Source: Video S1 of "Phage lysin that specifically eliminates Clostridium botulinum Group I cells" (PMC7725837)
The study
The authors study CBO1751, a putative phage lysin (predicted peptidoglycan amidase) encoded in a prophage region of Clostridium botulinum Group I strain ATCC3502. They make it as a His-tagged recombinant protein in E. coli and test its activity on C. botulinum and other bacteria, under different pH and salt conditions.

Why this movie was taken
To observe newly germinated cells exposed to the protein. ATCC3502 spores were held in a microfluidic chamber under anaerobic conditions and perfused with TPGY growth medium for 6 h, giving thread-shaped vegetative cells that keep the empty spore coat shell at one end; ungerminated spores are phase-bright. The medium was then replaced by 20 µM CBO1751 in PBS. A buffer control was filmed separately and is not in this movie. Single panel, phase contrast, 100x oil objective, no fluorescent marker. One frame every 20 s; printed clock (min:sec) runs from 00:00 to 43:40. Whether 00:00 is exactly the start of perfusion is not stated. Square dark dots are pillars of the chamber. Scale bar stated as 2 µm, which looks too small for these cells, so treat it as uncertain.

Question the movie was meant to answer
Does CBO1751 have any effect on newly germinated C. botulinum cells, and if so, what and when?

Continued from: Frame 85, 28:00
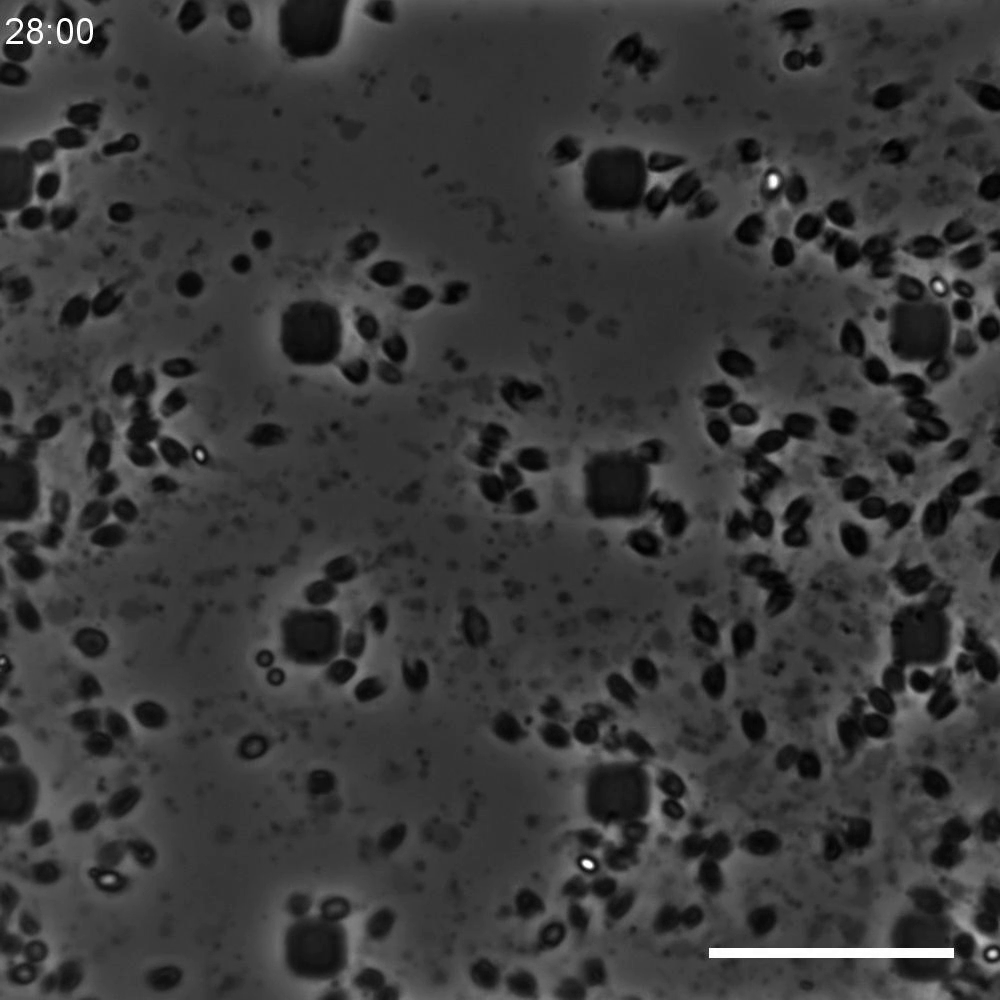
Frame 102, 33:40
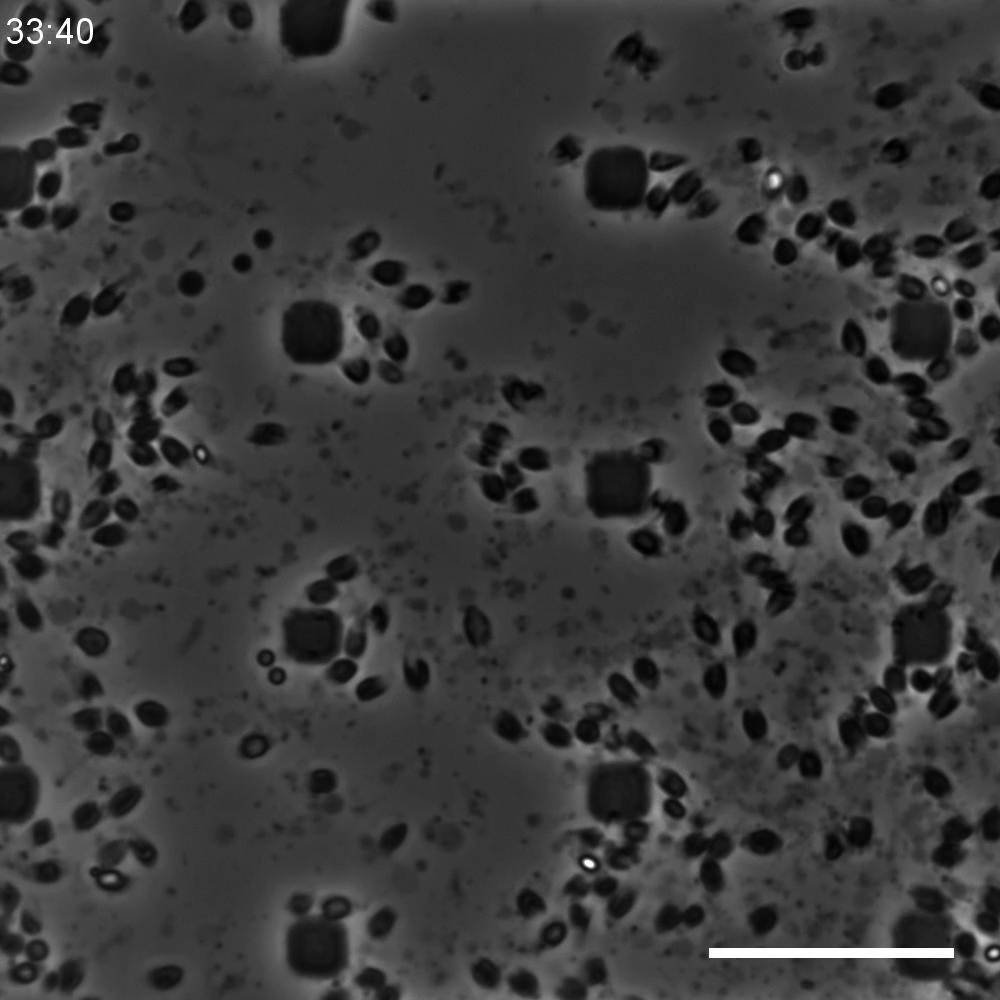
The population has reached its endpoint: lysis has stopped because no recognisable vegetative cells remain in view. Over nearly six minutes no further cell disappears, and the coats and most cell debris hold their places apart from a slight shift of the whole field. Nothing regrows, as expected for ruptured cells in nutrient-free PBS.

The separate dark spheres on the left keep their density and keep their diameter to within about 2%, so whatever encloses them is stable. For probable protoplasts this is somewhat surprising, because bacterial protoplasts usually need stronger osmotic support than PBS gives. They may have retained some wall or lost solutes while rounding up.

The dormant spores stay refractile, so they have neither germinated nor visibly lost core dehydration. Their coats probably keep the enzyme from the cortex, and in other spore-formers many cortex sugars have lost the peptides an amidase needs (PMC8496864). Dormancy would also protect them from starvation-induced autolysis, so their survival does not separate the two causes.

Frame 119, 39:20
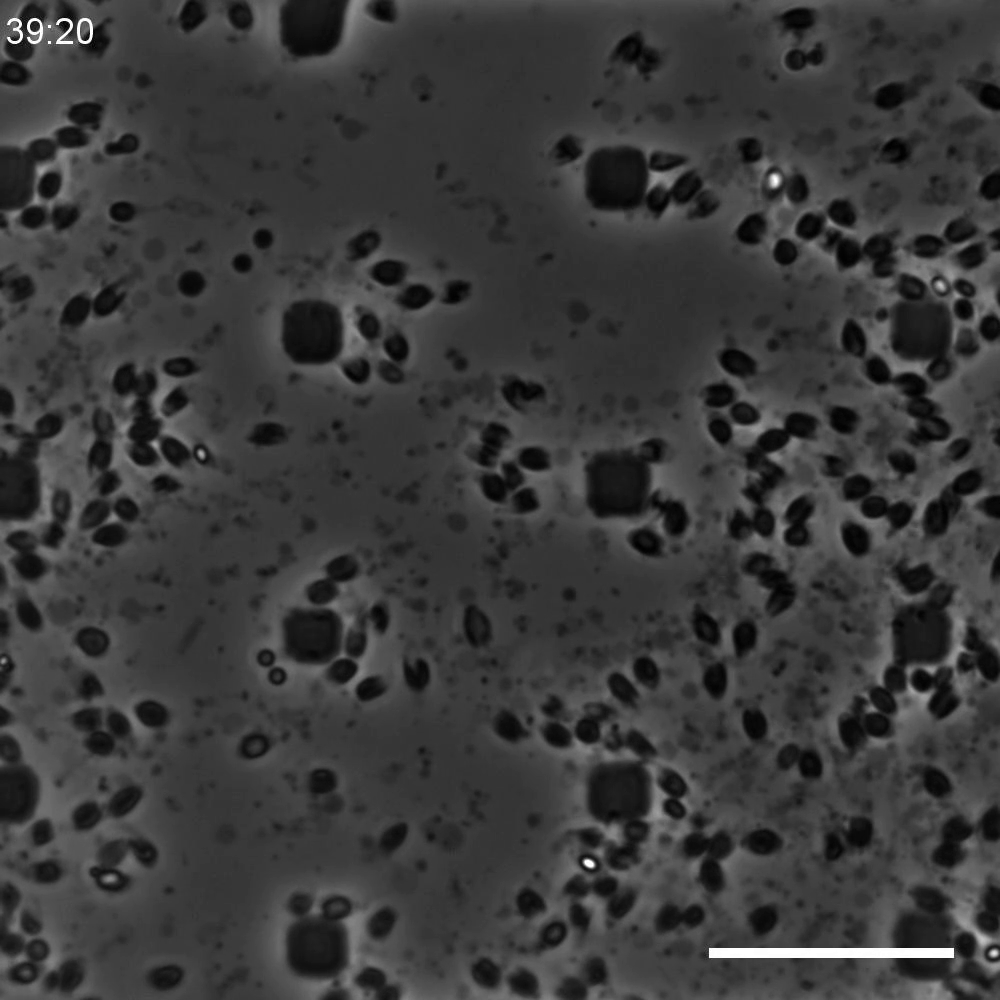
The system did not visibly change: the lysed population stays at its endpoint, with no further cell loss, swelling or regrowth over nearly six minutes. Every spore coat and most of the debris keep their places, so this material is probably stuck to the chamber, and no enzyme-driven breakdown of it can be seen.

The separate dark spheres on the left, and those beside a coat in the upper right, keep their size and density. A wall-free protoplast under strong osmotic stress would be expected to swell or burst, so these bodies are probably close to osmotic balance or still braced by residual wall; stability alone does not show that they are alive.

The dormant spores remain refractile, so their cores stay dehydrated and they show no sign of germinating. All visible killing therefore fell between about 07:00 and 26:40 and was confined to germinated cells. That selectivity fits CBO1751 cutting exposed peptidoglycan, but only the separate buffer control can exclude starvation-induced autolysis.

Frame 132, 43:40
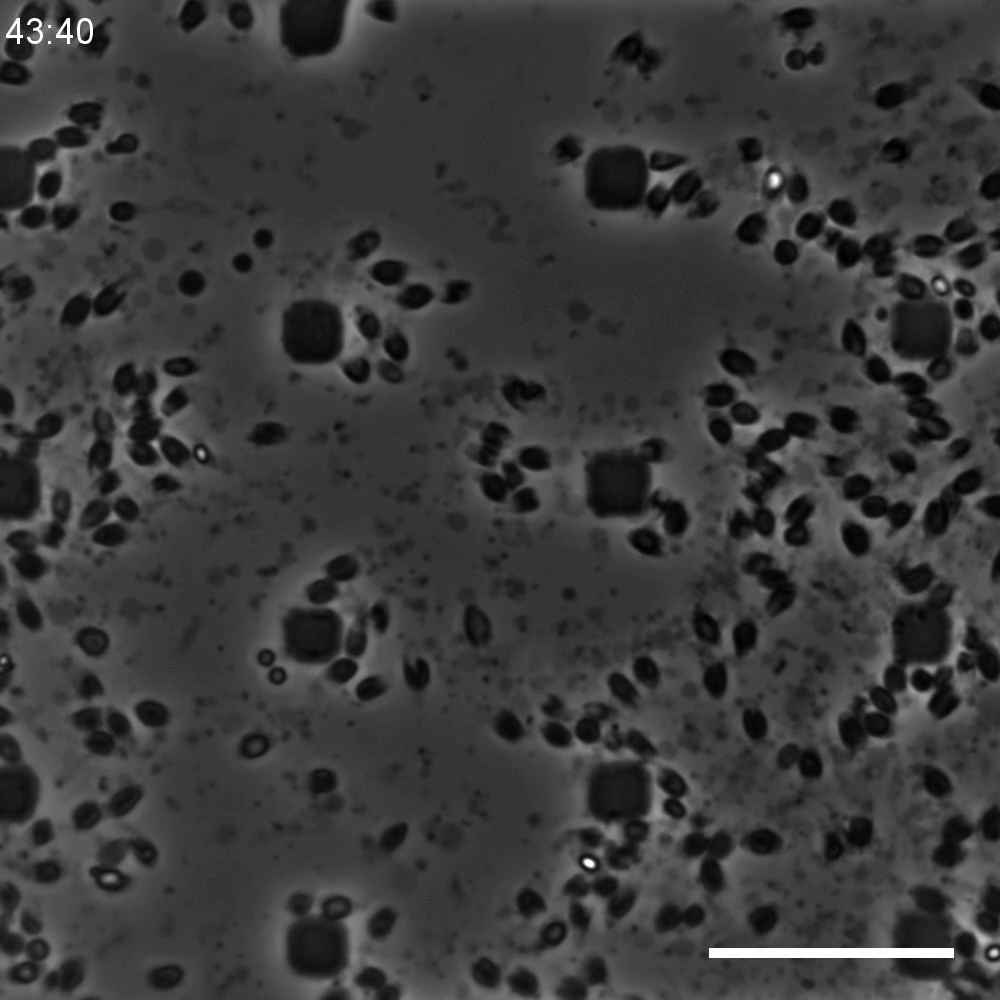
The lysed population did not visibly change over the last four minutes: no cell is lost, nothing regrows, and the coats, most debris and the dark spheres keep their places and density. The handful of dormant spores stay refractile to the end, so their cores remain dehydrated, and roughly 17 minutes without a further lysis event mark a true endpoint rather than a pause.

Many coats are still dark, and phase contrast cannot separate a thick empty shell from one still holding a short cell, so complete lysis is shown only for the cells that had emerged.

For the question asked, emerged *C. botulinum* cells kept their contents for about seven minutes of clock time. Most then burst compartment by compartment until about 26:40, while a few rounded up into stable, probably protoplast, spheres. That delay and abruptness fit CBO1751 weakening exposed peptidoglycan until it could no longer hold turgor or shape, but attributing the lysis to the enzyme still depends on the buffer control.

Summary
Newly emerged *C. botulinum* cells depend on peptidoglycan to contain turgor and to stay rod-shaped. An amidase that cuts enough peptide attachments from outside should make the wall give way, so the membrane ruptures and the cytoplasm escapes. From 00:00 until about 07:00 the threads stayed dark and smooth. An isolated thread lengthened by less than about 1%, as expected once PBS removed nutrients. Stretches of thread then abruptly lost their contents while neighbouring stretches stayed dark, in one case ending at joints already visible, so these threads were chains of separately sealed cells. A few cells instead became dark spheres within 20 seconds. Lysis spread from the left, where nearly all cells were gone by 16:00, into the dense mats on the right, which were almost cleared by 22:20. The last visible emerged cell disappeared by 26:40, and nothing regrew by 43:40. Spore coats, debris and stable spheres remained. Dormant spores stayed refractile, probably because their coats and modified cortex shield them. The long delay and sudden loss suggest hidden wall damage reaching a threshold.

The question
The movie answers the question partly. It clearly shows what happens during exposure and when: emerged cells are intact at 00:00 and through 06:20, lyse from about 07:00 (many gaps by 11:00, left side nearly cleared by 16:40), and are all gone by 26:40, as 33:40 and 43:40 confirm. Dormant spores show no visible change. Rapid lysis by compartment, with loss of rod shape in some cells, fits a wall-cutting amidase. The movie cannot assign the cause, because the switch to PBS could itself trigger autolysis; that needs the separate buffer control. Growth had already stopped at 00:00, so PBS had probably arrived by then, but when the enzyme reached each cell is unknown. Cells hidden inside coats cannot be scored.

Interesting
First, some cells rounded up instead of bursting: the large loop's tail by 09:40, a rod beside a pillar at 11:40, a thread in the upper right at 14:40 and a curled cell by 15:20. Spheres also fused, at 10:40–11:00 and again at 26:00–26:40. I am fairly sure that they are protoplasts or cells with little wall; whether they live is unknown. Membrane and wall dyes, followed by osmotic shock or return to rich medium, would test identity and viability.

Second, neighbouring compartments in one chain fail minutes apart. I am sure of the staggering but not of its cause, which could be differences in wall age, turgor, autolysin activity or the S-layer, which hinders attachment of this lysin's binding domain in ATCC3502 (PMC9368847). Fluorescent D-amino acid labelling and S-layer imaging before exposure could relate failure to each.

Third, cells on the right lyse later: half of the loss came near 11:20 in the leftmost quarter and 17:10 in the rightmost. Distance across the field predicted the delay better than crowding, and packed threads at the far left went early. Slow delivery, enzyme depletion or uneven medium exchange could cause it. Labelled CBO1751, an inert tracer dye and reversed flow would separate these.

